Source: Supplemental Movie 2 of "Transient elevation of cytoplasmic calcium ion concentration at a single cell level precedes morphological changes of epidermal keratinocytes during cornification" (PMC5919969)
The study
The authors use two-photon microscopy on the skin of living, isoflurane-anaesthetised mice to follow cytoplasmic calcium in keratinocytes of different epidermal layers, and ask how it relates to their differentiation and to cornification, the cell death that forms the outer skin barrier.

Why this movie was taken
It is part of the basic description of the basal layer, the lowest layer of the epidermis, in a steady state, with no wound or drug. The mice express the calcium sensor GCaMP3 systemically (green, brighter when calcium rises). Blue is second-harmonic generation from dermal collagen; red, where present, is autofluorescence. The site is probably ear skin, as in the matching text and figure, but the caption does not say. Single panel, horizontal view. The printed clock runs from 0 to 10 min; about 301 distinct frames suggest roughly 2 s per time point (inferred), and some frames in the file are repeats. Scale bar 50 µm.

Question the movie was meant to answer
Does calcium in basal-layer cells change over time in undisturbed skin, and if so, in which cells, for how long, and in what spatial arrangement?

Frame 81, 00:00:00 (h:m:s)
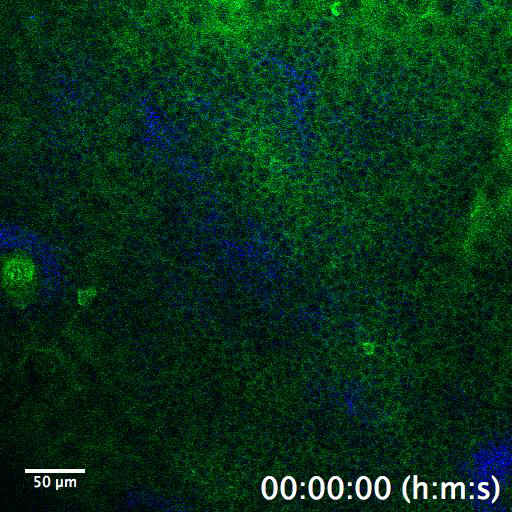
Basal keratinocytes, the proliferative cells of the epidermis, sit on a basement membrane above dermal collagen, and their daughters move upward to differentiate and eventually cornify. Like other cells, they hold cytoplasmic calcium near 100 nM by pumping it out or into the endoplasmic reticulum; release from that store, or entry across the plasma membrane, can raise it within seconds, and gap junctions or extracellular ATP can carry the rise to neighbours. In cultured keratinocytes, sustained calcium elevation promotes differentiation. The movie asks whether such signals arise here without injury, and whether cells fire alone or in groups.

At this moment most of the sheet appears to be at rest: GCaMP3 is dim in the cytoplasm around small, closely packed dark spots, probably nuclei, which largely exclude the sensor. The plane does not hold only basal cells. The authors' outline, shown before the recording starts, marks the round, collagen-rimmed structure as a hair follicle and two opposite corners as spinous-granular layer, so the skin surface undulates through the focal plane; patches of collagen show where the plane grazes the dermis. A signal in those corners may come from differentiating cells. A few isolated cells are brighter, including one with a ring of GCaMP3 around a dark centre and an angular one beside the follicle; they may have raised calcium, though more sensor or a different cell type could also explain them. Only change over time will identify calcium signals.

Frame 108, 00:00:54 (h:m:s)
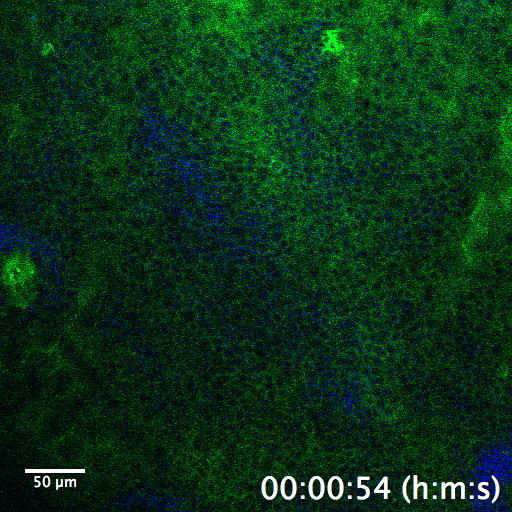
Basal keratinocytes are producing brief, local calcium rises without any wound, while most of the sheet stays at rest. The ring-shaped cell seen at the start had dimmed by 8 s, too fast for loss of the sensor protein, so a calcium transient is the best reading. Other single cells then lit up at scattered sites. Tight groups of neighbours also brightened together. The first, near the upper edge, began at 12 s as two or three cells and had about ten raised 2 s later, covering some 30 µm; it then shrank cell by cell and was at rest by 30 s. A group of about four beside the lower collagen patch, where a lone cell had flashed at 30 s, came and went between 36 and 54 s. A third, bright from 44 s and still raised, lies on the authors' border between basal and spinous-granular cells.

The growth of the first group from a few central cells suggests a signal passing outward, probably through gap junctions or released ATP, but 2 s sampling barely catches it. Recovery over seconds fits pumps clearing calcium after a short release. The groups stay small, so the signal probably dies out after a few cells.

The angular cell beside the follicle behaves differently: it faded smoothly from about 30 s and is now nearly gone. Collagen there weakened only from about 44 s, so focus alone does not explain the fading.

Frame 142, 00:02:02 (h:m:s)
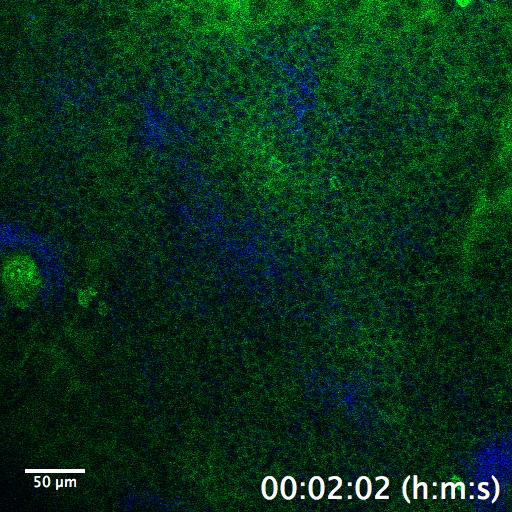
Basal keratinocytes keep producing these calcium transients at new places, and some cells now fire again. The group near the upper edge, bright at 44 and 54 s, had almost faded by 1:06. Beside the lower collagen patch, where about four cells had been raised from 36 to 54 s, there was another flash at 1:04 that lasted only about 4 s, so cells at this site can release calcium again within tens of seconds. Lone cells at other sites were dim again within about 10 s; a tight pair was raised from 1:12 to about 1:30.

At 1:26 a second cell or pair lit up about 40 µm from the fading pair. The cells between stayed dim, which argues against a simple relay through touching cells; diffusing ATP or independent firing could both explain it. Most cells stay silent, so each probably fires rarely, perhaps through occasional release from its endoplasmic reticulum.

Beside the follicle, the angular cell that was bright at the start and had dimmed by about 1:00 has brightened again since about 1:40. Its rise over some 20 s is much slower than the flashes elsewhere, so it may clear or release calcium differently, or be another cell type. A small neighbour joined it at 1:54 and the follicle's flank brightened from 1:56. Collagen around the follicle is clearer too, so focus may contribute to this patch.

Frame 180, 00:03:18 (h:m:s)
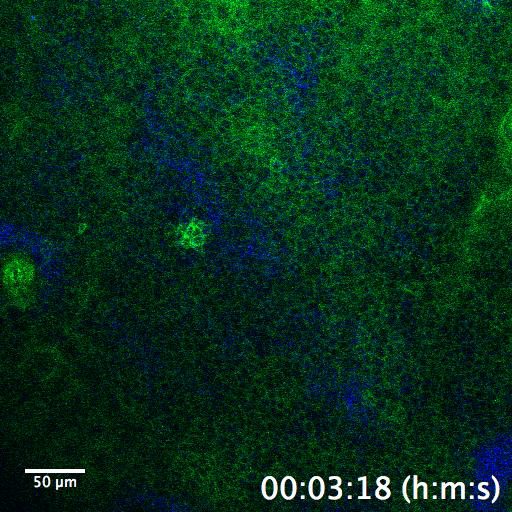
Neighbouring basal keratinocytes are now sharing calcium rises in larger clusters. The current one, at rest until 3:12, began as two or three cells at 3:14 and has nearly doubled its footprint in 4 s, to a compact rosette close to 30 µm across with raised GCaMP3 around dark nuclei. Its edge has moved outward at roughly 1 µm/s. Growth by touching neighbours suggests a messenger spreading from a few starter cells, such as IP3 or calcium through gap junctions, or released ATP.

Cells also recover at different rates. The angular cell beside the follicle, up since about 1:40, peaked near 2:20 and faded smoothly to rest by about 2:50, roughly 70 s in all, while its small neighbour rose after it and stayed lit until 3:14. A cluster bright from 2:50 had shrunk to one or two cells by 3:06 and was silent by 3:18, so each cell probably clears calcium for itself. That cluster and the rosette lie over 100 µm apart with quiet cells between, which favours independent initiation. The patch beside the lower collagen fired yet again, briefly at 2:50 and as a small group of about three at 3:06–3:10, so its cells seem unusually excitable.

One ring-shaped cell stays moderately bright throughout; it may have more sensor, sustained calcium or a different identity.

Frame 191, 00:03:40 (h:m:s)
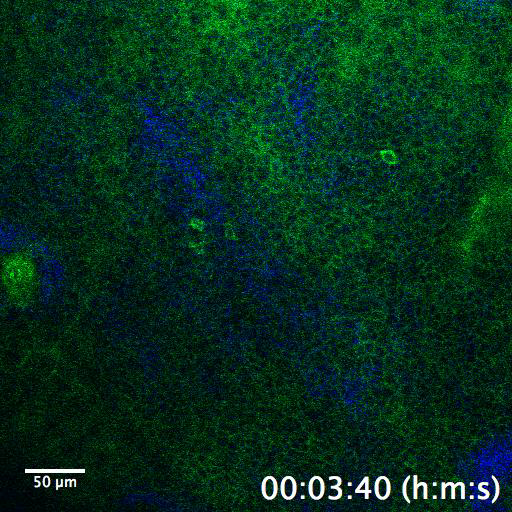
The clustered keratinocytes kept recruiting neighbours after 3:18 and are now ending their shared calcium rise cell by cell. The rosette reached its full width, about 33 µm, within 6 to 8 s of its start and then grew no further apart from a late flank cell, so the messenger probably fades with distance. Most of it stayed raised until about 3:32, thinned by 3:36, and now only an upper and a lower cell remain, roughly 30 s in all. Cells between them recovered first, perhaps because they pump calcium out faster.

The late cells include one touching the rosette's flank, raised by 3:24, and another, separated by a narrow dim gap, by 3:36. The gap fits diffusing ATP better than strict contact relay, though independent firing remains possible.

Single cells fire elsewhere: one was raised from about 3:28, another from about 3:20 to 3:30, and a ring-shaped cell about 175 µm from the rosette has been lit since 3:38, with quiet cells between. A small cell near the follicle, raised from 3:12, had recovered by about 3:30.

The ring-shaped cell I called steadily bright no longer stands out clearly, so a sustained calcium rise is unproven; focus may contribute.

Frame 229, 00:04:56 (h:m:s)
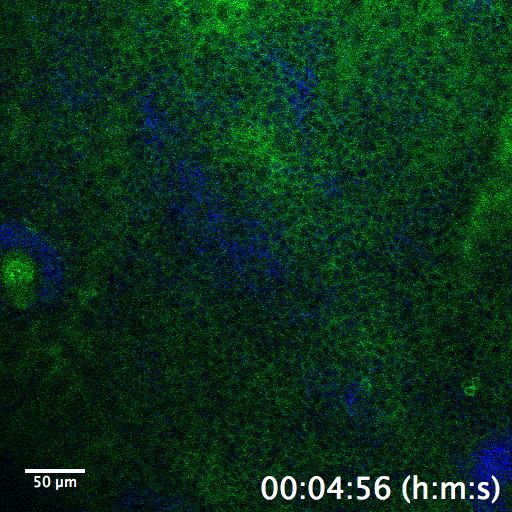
The basal layer has just run its largest and brightest shared calcium rise so far, then returned to rest. Near the upper edge, on the basal side of the authors' outline, a lobed cluster of probably ten to fifteen keratinocytes was silent at 3:52, already strongly raised at 3:56 and nearly 40 µm across by 4:02. It stayed high until about 4:20, shrank to a few cells by 4:28 and was quiet by 4:34. A rise within about 4 s and a staggered decline over some 15 s fit rapid release, spread through gap junctions or ATP, and then each cell pumping calcium away at its own pace. Its restricted extent again suggests the signal fades or its neighbours are refractory.

The rosette was silent by 3:52. The lone ring-shaped cell stayed raised from 3:38 to 3:56, so some single cells outlast the roughly 10 s I saw earlier. The patch beside the lower collagen fired once more at 3:46, as a single cell. Two brief signals, around 4:06 and 4:32, lie in the region marked spinous-granular, so differentiating cells may fire too. Far from the cluster, a group of about four cells, faint at 4:44, lit up at 4:50 and is already fading. Beside the follicle the angular cell has been faintly raised since about 4:20, its third and weakest rise; collagen there has been weakening, so better focus is not the reason.

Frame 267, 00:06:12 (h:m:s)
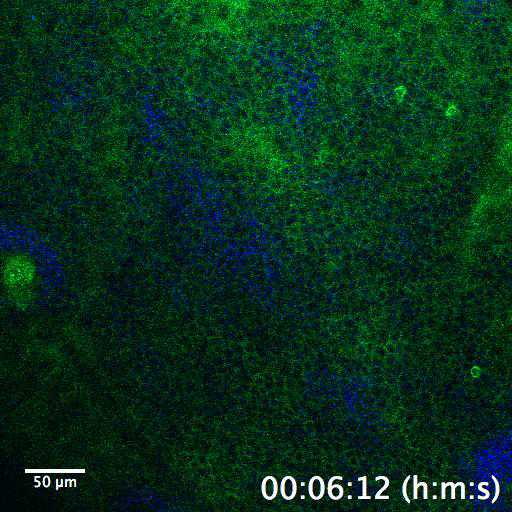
The basal layer has shifted back to single cells and very small groups, so no large shared rise followed the lobed cluster. The group of about four cells lit at 4:50 had thinned to one or two by 4:56 and was silent by 5:08. About 15–20 µm away, a tight group of roughly three keratinocytes was raised from about 5:30 to 5:46 and only faint at 6:00. At 6:12 one ring-shaped cell is bright there. A nearby cell may have joined late, or a group member may have fired again, so this patch may be temporarily more excitable, perhaps through local ATP or primed stores. The patch beside the lower collagen also fired again, with two or three cells at 5:22–5:28.

Other cells fired alone at scattered sites, several for no more than 4 s. In the region the authors mark as spinous-granular, one cell has stayed raised since 6:00 and another about 45 µm away is now bright with quiet cells between, so isolated firing may not be restricted to basal cells. The angular cell beside the follicle had returned to rest by 5:22, about a minute after its weak rise began, and a nearby spot appeared briefly at 5:46. The broad central brightness persists, consistent with tissue depth rather than calcium.

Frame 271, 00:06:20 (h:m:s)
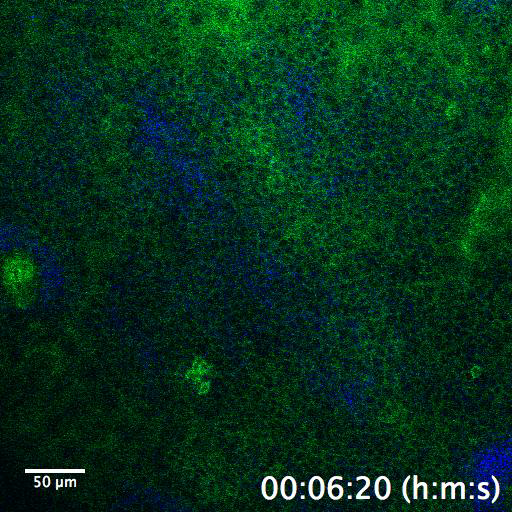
The basal layer has started another shared calcium rise. A compact group about 25 by 30 µm, probably five to eight keratinocytes, was at rest at 6:16, strongly raised at 6:18 and already slightly dimmer at 6:20. All its visible cells rose within about 2 s, so any spread from the middle would have covered some 15 µm in that time. Calcium or IP3 passing through gap junctions, or diffusing ATP, could plausibly do this, but so could a common trigger; no starter cell is resolved. Surrounding cells stay quiet. One lobe of the group overlaps the cluster that fired at 2:50–3:08, so some of these cells have probably fired twice, about 3 min apart.

Lone cells show a wide range of durations. Two flashed at separate sites, at 6:14 and 6:16, each at about half strength 2 s later and gone after 4 s, although small focal shifts might shorten such flashes. In the spinous-granular region, one cell had largely recovered by 6:14 while its companion faded gradually, and the ring-shaped basal cell stayed bright until 6:18, then dimmed. My earlier figure of roughly 10 s for single cells therefore missed the shortest transients, and probably undercounted firing cells.

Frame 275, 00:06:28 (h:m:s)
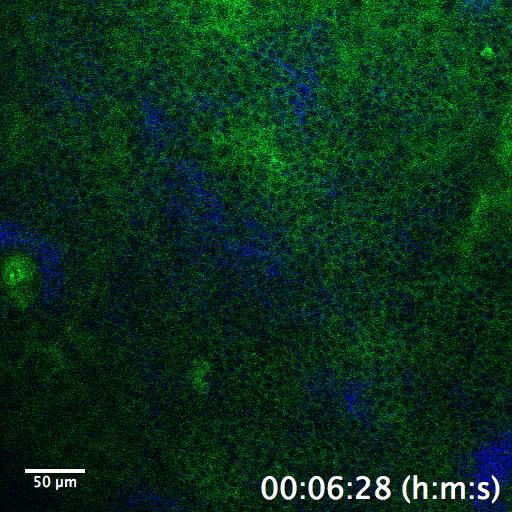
The grouped keratinocytes are now returning their calcium toward rest, having risen much faster than they recover. After lighting up within about 2 s, the group stayed strongly raised to 6:22, weakened by 6:24, and is now a faint crescent, one flank having recovered first. That asymmetry fits rapid release followed by slower pumping of calcium into the endoplasmic reticulum or out of the cell, although the sensor's own decay may account for some of the delay. No bordering cells visibly joined, so the signal probably stopped at the original group.

Single cells kept firing independently. The ring-shaped cell far to one side had faded by 6:24, while another, in the region marked spinous-granular, brightened by 6:22 and remains raised. A third, about 110 µm from the group with quiet cells between, was raised at 6:24 and 6:26 but not now. Its onset looks genuine, but collagen shifted again as it disappeared, so focus may have shortened its apparent duration.

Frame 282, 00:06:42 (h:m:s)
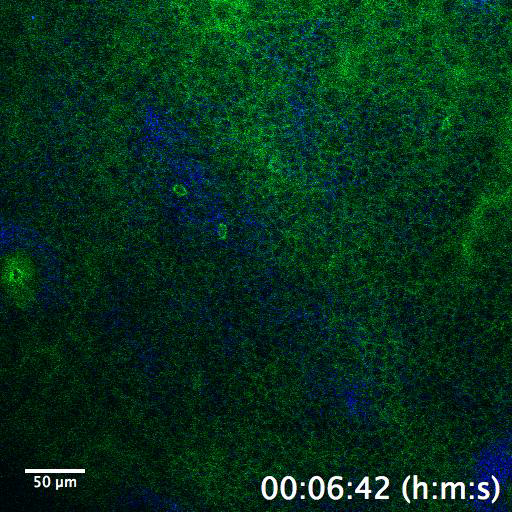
Basal keratinocytes have returned to firing alone as the shared calcium rise finishes. The group's last crescent shrank to about one cell by 6:36 and reached background by about 6:44, so full recovery took some 24 s after a rise of about 2 s, probably because the slowest cells pump calcium away at their own pace. The lone cell in the spinous-granular region stayed raised until 6:36 and was silent by 6:38, nearly 20 s in all.

Two cells in the collagen-rich area, probably close to the basement membrane, have now fired: one by 6:38, the other at 6:42, about 50 µm away. GCaMP3 rings their dark nuclei, so the rise is cytoplasmic. Quiet cells lie between them, arguing against contact relay; independent firing is simplest, although diffusing ATP could reach selectively responsive cells. The first cell's dip at 6:40 came with a shift in collagen and tissue brightness, so focus, rather than a second release, probably explains it. A third, fainter cell has brightened far off since 6:40, also in the area outlined as spinous-granular. The second collagen-area cell lies next to, or is, the one that fired late beside the rosette at 3:36, so it may respond readily.

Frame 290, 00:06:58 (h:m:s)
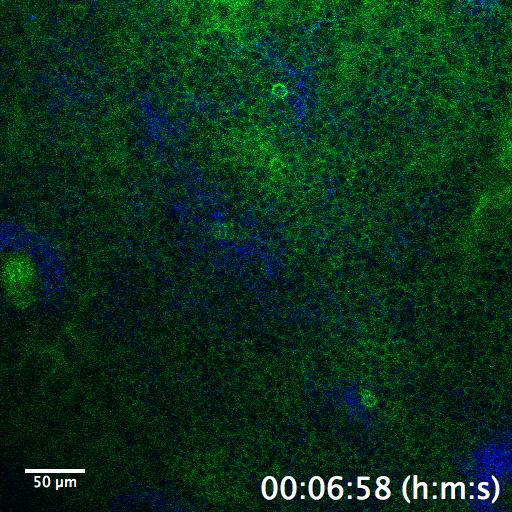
Basal keratinocytes are firing one at a time or with only weak company, and several of these single-cell rises last well over 10 s. The first cell in the collagen-rich area stayed raised from 6:38 to 6:50, weakened at 6:52 and was silent by 6:56. Its partner held until 6:56 and is now faint, but one or two cells touching it have become faintly raised, roughly doubling the responding area. The order, one cell alone for over 10 s and then its neighbours, suggests a weak signal passing by contact or by ATP.

Two more cells, about 90 µm apart, both lit up between 6:44 and 6:48 with quiet cells between them. One faded by 6:58; the other is still bright. A third fired by 6:56, some 185 µm from the fading partner, in the patch beside the lower collagen that has fired repeatedly since 0:30. Such scatter favours independent store release over a travelling wave, with some sites more excitable than others.

The still-bright upper cell began as a crescent and closed into a ring over about 8 s. Calcium normally crosses a cell faster than that, so changing focus through uneven cytoplasm is likelier than a slow internal wave.

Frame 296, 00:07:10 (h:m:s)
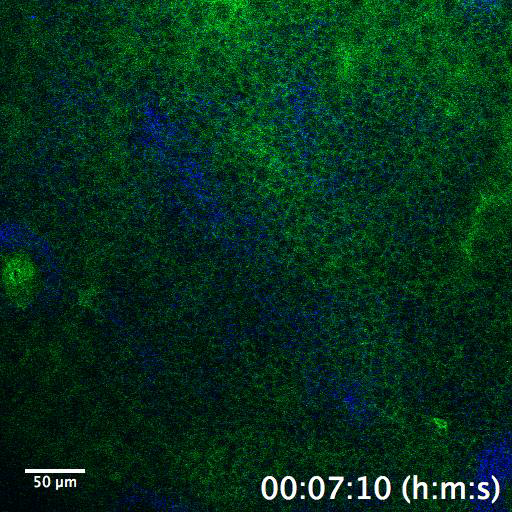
Three keratinocytes have returned their calcium to rest one after another, while new signals started elsewhere and no large cluster formed. The upper ring-shaped cell weakened from 7:04 and was gone by 7:08, about 20 s in all. The later-firing cell in the collagen-rich area lingered faintly, with its neighbours, to about 7:10, and the cell beside the lower collagen patch faded after roughly 10 s. Focus jitters from one time point to the next, but collagen looks alike at 6:58 and 7:06, and the upper and lower cells are clearly dimmer at the second time, so the loss is real calcium recovery.

A small angular cell, dark at 7:00, was raised by 7:02 and remains so, about 65 µm from the lower cell with quiet cells between. It may be a keratinocyte cut obliquely or a resident immune cell, since GCaMP3 is systemic. Beside the follicle, the larger angular cell that rose around 0:00, 2:20 and 5:00 is slowly brightening for a fourth time, and its small neighbour, raised at 1:54 and 2:40, flashed at 7:04. Repeated slow rises in one cell, some 2 to 3 min apart, suggest an intrinsic slow calcium oscillation, though its identity stays open.

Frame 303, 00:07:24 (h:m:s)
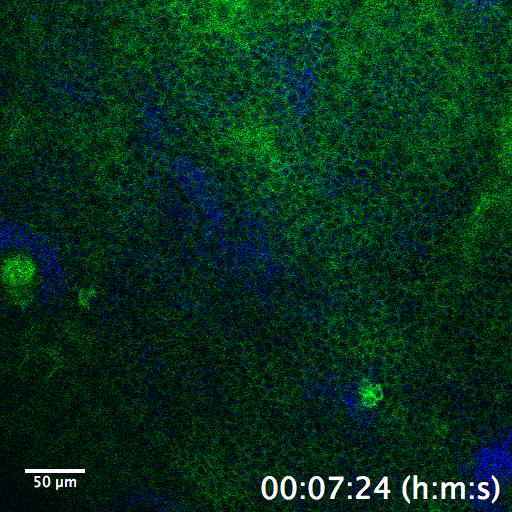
Basal keratinocytes are starting another shared calcium rise, and this time a starter cell precedes it. One ring-shaped cell beside the lower collagen patch, silent at 7:16, was raised at 7:20; at 7:22 it and two neighbours were faint, and by 7:24 they form a bright group of three or four cells across about 20 µm. The starter occupies the same place as the cell that fired alone from 6:56 to about 7:10, and the group closely matches the one raised at 0:36–0:54, so the same few cells are probably firing again. The order fits a signal passing from an excitable cell to its immediate neighbours, by gap junctions or ATP. The site was dark at 7:14–7:18, so the onset is real, but focus may account for the 7:22 dip.

The small angular cell nearby weakened from 7:20 and is now at background, after about 20 s. Such recovery argues against simply higher sensor content, but its identity stays open. A second small cell about 45 µm from it was raised from 7:12 and then faded. Beside the follicle, the larger angular cell continues its slow rise.

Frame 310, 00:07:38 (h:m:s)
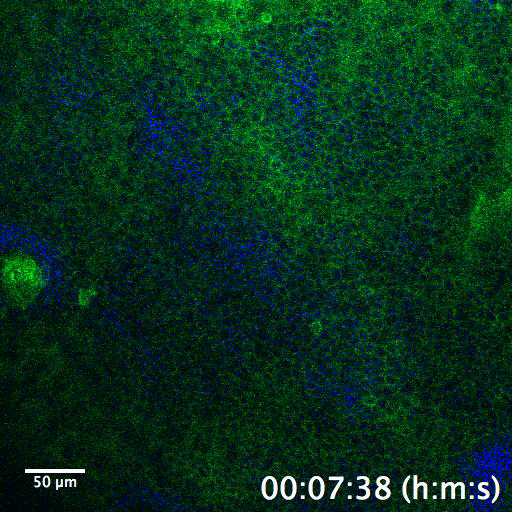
The shared calcium rise beside the lower collagen patch is ending after about 18 s, as its keratinocytes clear calcium one by one. The group was largest at 7:26, with about four raised cells across 23 µm, and its area then shrank steadily through changing focus, so this is real recovery. From 7:34 a single ring-shaped cell remained, the one that had started the rise at 7:20, and it is now nearly at rest. The signal spread no further, consistent with a messenger that fades within about one cell layer.

Meanwhile, single cells fired in scattered places. One about 85 µm from the group appeared at 7:26, weakened from 7:34 and is now gone. Another, about 50 µm from it, has been raised since 7:32, and one near the upper edge, in the area marked spinous-granular, since 7:36. Within the broadly bright central region, one cell flashed at 7:28 and faded by 7:34, as others there had done around 4:20 and 4:44, so that region fires too. The angular cell beside the follicle stays raised, about 40 s now, and the follicle's own flank has begun to brighten since 7:36.

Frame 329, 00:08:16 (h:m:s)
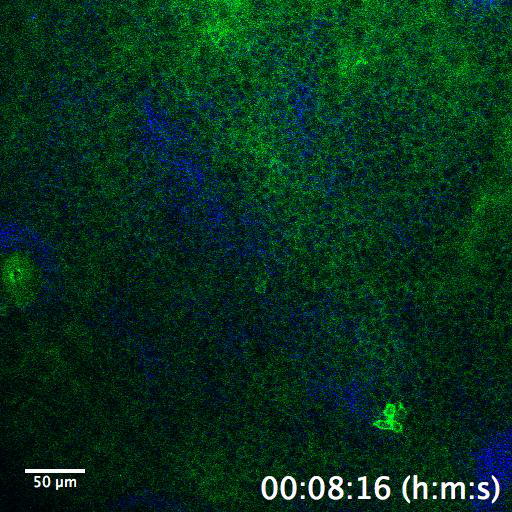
The basal layer has run three shared calcium rises, and the brightest clearly grew by recruitment. Near the upper edge, one cell was faintly raised from 7:42 and two were bright by 7:50. By 7:56 they were part of a star-shaped cluster about 25–30 µm across, which held until 8:10. A starter cell active for some 8 s before its neighbours joined is good evidence for a messenger passed between cells, through gap junctions or ATP. By 8:16 only that first cell was still faintly raised, a faster and more uniform recovery than in earlier groups. The cluster partly overlaps the flank of the lobed one at 4:00, so this site is active again.

At the follicle, the flank raised from 7:36 was followed at 7:40–7:42 by cells just outside it, toward the angular cell, and all had recovered by about 7:56. This looks like a local spread along the follicle mouth. The angular cell itself weakened by 7:56 and was gone by 8:04, about a minute in all, so its rise was long but reversible.

A third group, about 350 µm from the star, was dark at 8:12, showed two cells at 8:14 and has four or five strongly raised now. It lies only about 20 µm from the cell that ended the group near 7:38, so this patch stays more excitable.

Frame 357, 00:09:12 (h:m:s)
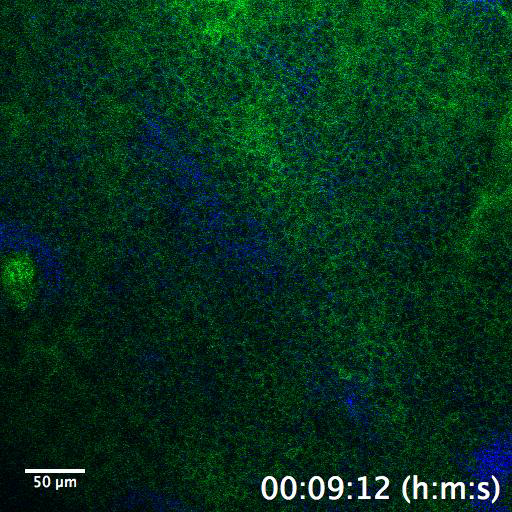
Basal keratinocytes next to the lower collagen patch have recruited neighbours into a larger shared calcium rise, then returned to rest. The group of two cells at 8:14 and four or five at 8:16 was already a rosette about 30 µm across at 8:20, probably eight to ten cells, so its edge advanced at roughly 1 µm/s. It then stayed strongly raised for some 15 s without spreading much further and was nearly silent by 8:44. An early advance that stops abruptly suits a messenger that passes through gap junctions or as ATP and fades, or meets refractory cells. Its cells recovered over a similar period, perhaps because the shared stimulus ended.

A smaller recruitment followed between the follicle and the rosette: one cell was raised at 8:34, two or three touching cells at 8:44, and only a faint one at 8:54. Near the upper edge, a compact group was bright at 9:02 and had largely faded by 9:06; it occupies the spot where the star-shaped cluster began at 7:50, so those cells probably fired again about a minute later. Single cells also fired at scattered sites, including one faint at 8:54, stronger at 9:02 and now silent. Most of the layer is at rest again, with one faint cell about 50 µm from the former rosette.

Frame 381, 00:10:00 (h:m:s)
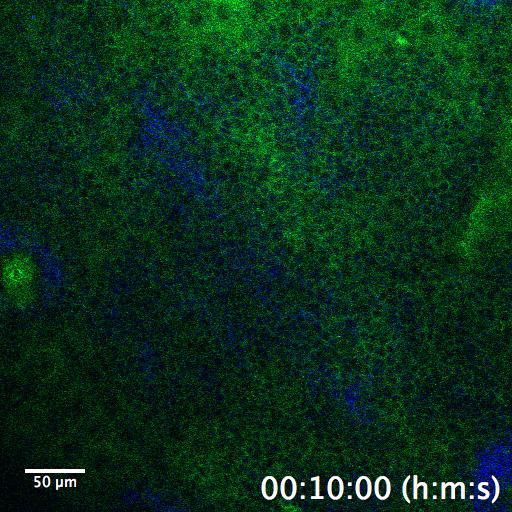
Basal keratinocytes end the recording in their single-cell mode, with no shared rise over these last 48 s. The faint cell near the former rosette was at background by 9:20, when a ring-shaped cell at the end of the central collagen band was strongly raised; it was silent by 9:28. The same ring had fired at 5:40, so it released calcium twice, about 3.5 min apart. Another fired alone around 9:36, roughly 90 µm from the follicle, and was gone by 9:44. In the region marked spinous-granular, small spots appeared at 9:20 and 9:28, and one compact cell is raised now. A patch at the lower edge is also brighter.

Over 10 min, undisturbed epidermal cells thus fired sparsely, alone for about 2–20 s (about a minute in the slow angular cell) or in groups of roughly 3–15. Several groups grew by recruitment over 2–8 s, yet none became a tissue-wide wave, so coupling is probably local. A few sites fired again and again, above all the patch beside the lower collagen, so excitability differs between cells. Whether gap junctions or ATP carry the signal, and whether it affects differentiation, this movie cannot say.

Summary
Basal keratinocytes keep cytoplasmic calcium low by pumping it out or into the endoplasmic reticulum, so opening the store or membrane channels raises it within seconds. Here most cells stayed at rest while typically a few sites were active at any moment, without a wound; roughly 200 separate rises occurred in 10 min. Single cells fired throughout, such as the ring-shaped cell at 3:38–3:56.

Touching cells also shared rises, and several grew from a starter: a group at 0:12–0:14, rosettes at 3:14 and 8:14 that widened at roughly 1 µm/s for about 6 s, four cells behind one starter at 7:20, and a star-shaped cluster from 7:42. The largest, at 3:56–4:34, reached nearly 40 µm; a compact group at 6:18 rose within about 2 s and took some 24 s to recover. Fast release and slower clearance fit, although GCaMP3's own kinetics contribute. Growth stopped at about 20–40 µm, so a messenger probably passed locally and faded. Some sites fired repeatedly. By 10:00 only a compact cell and a patch at the lower edge stood out.

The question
The movie answers clearly that calcium changes in undisturbed skin: cells at rest in one frame light up and then recover, as around 6:16–6:42 and 7:16–7:38. Most single-cell rises last about 2–20 s, groups roughly 10–40 s, and one angular cell beside the follicle about a minute. Focal jitter blurs the shortest events, and 2 s sampling limits onset times.

Spatially, events are lone cells or patches of roughly 3–15, with no tissue-wide wave. They are scattered across the field but not randomly placed, because some sites refire. Most lie in the basal area, but about a quarter fall in an upper corner that the authors outline as spinous-granular. The border is approximate, so which layer these cells belong to needs a marker; in another study of mouse skin, spinous cells just above the basal layer were silent (PMC10140546). That study also found mostly single cells and neighbourhoods of up to about ten, close to what is seen here.

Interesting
1. The patch beside the lower collagen fired about ten times within 15 µm, from 0:30 to 7:38, often as the same ring-shaped cell with or without the same neighbours. The same number of basal events placed at random never crowded so many together, so the hotspot is well supported. Its cause is unknown: cell-cycle stage, primed stores or a nearby ATP source. In other work, G2 cells are needed for normal basal signalling (PMC10140546); a cell-cycle reporter over hour-long recordings would test this, and lineage tracing whether these cells differentiate.

2. The angular cell beside the follicle rose slowly four times, around 0:00, 2:20, 5:00 (weakly) and 7:40, without following collagen brightness. A slow calcium oscillation is likely, with moderate confidence; it could be a keratinocyte or an immune cell. Keratin-14 and immune-cell reporters would decide.

3. Recruitment stopped within about 40 µm. The messenger may fade, or surrounding cells may be refractory or poorly coupled. Local spread persists in mouse epidermis without connexin 43 (PMC10140546), so ATP or another connexin could suffice. Faster volumetric imaging with connexin blockers or ATP-degrading apyrase would separate these.

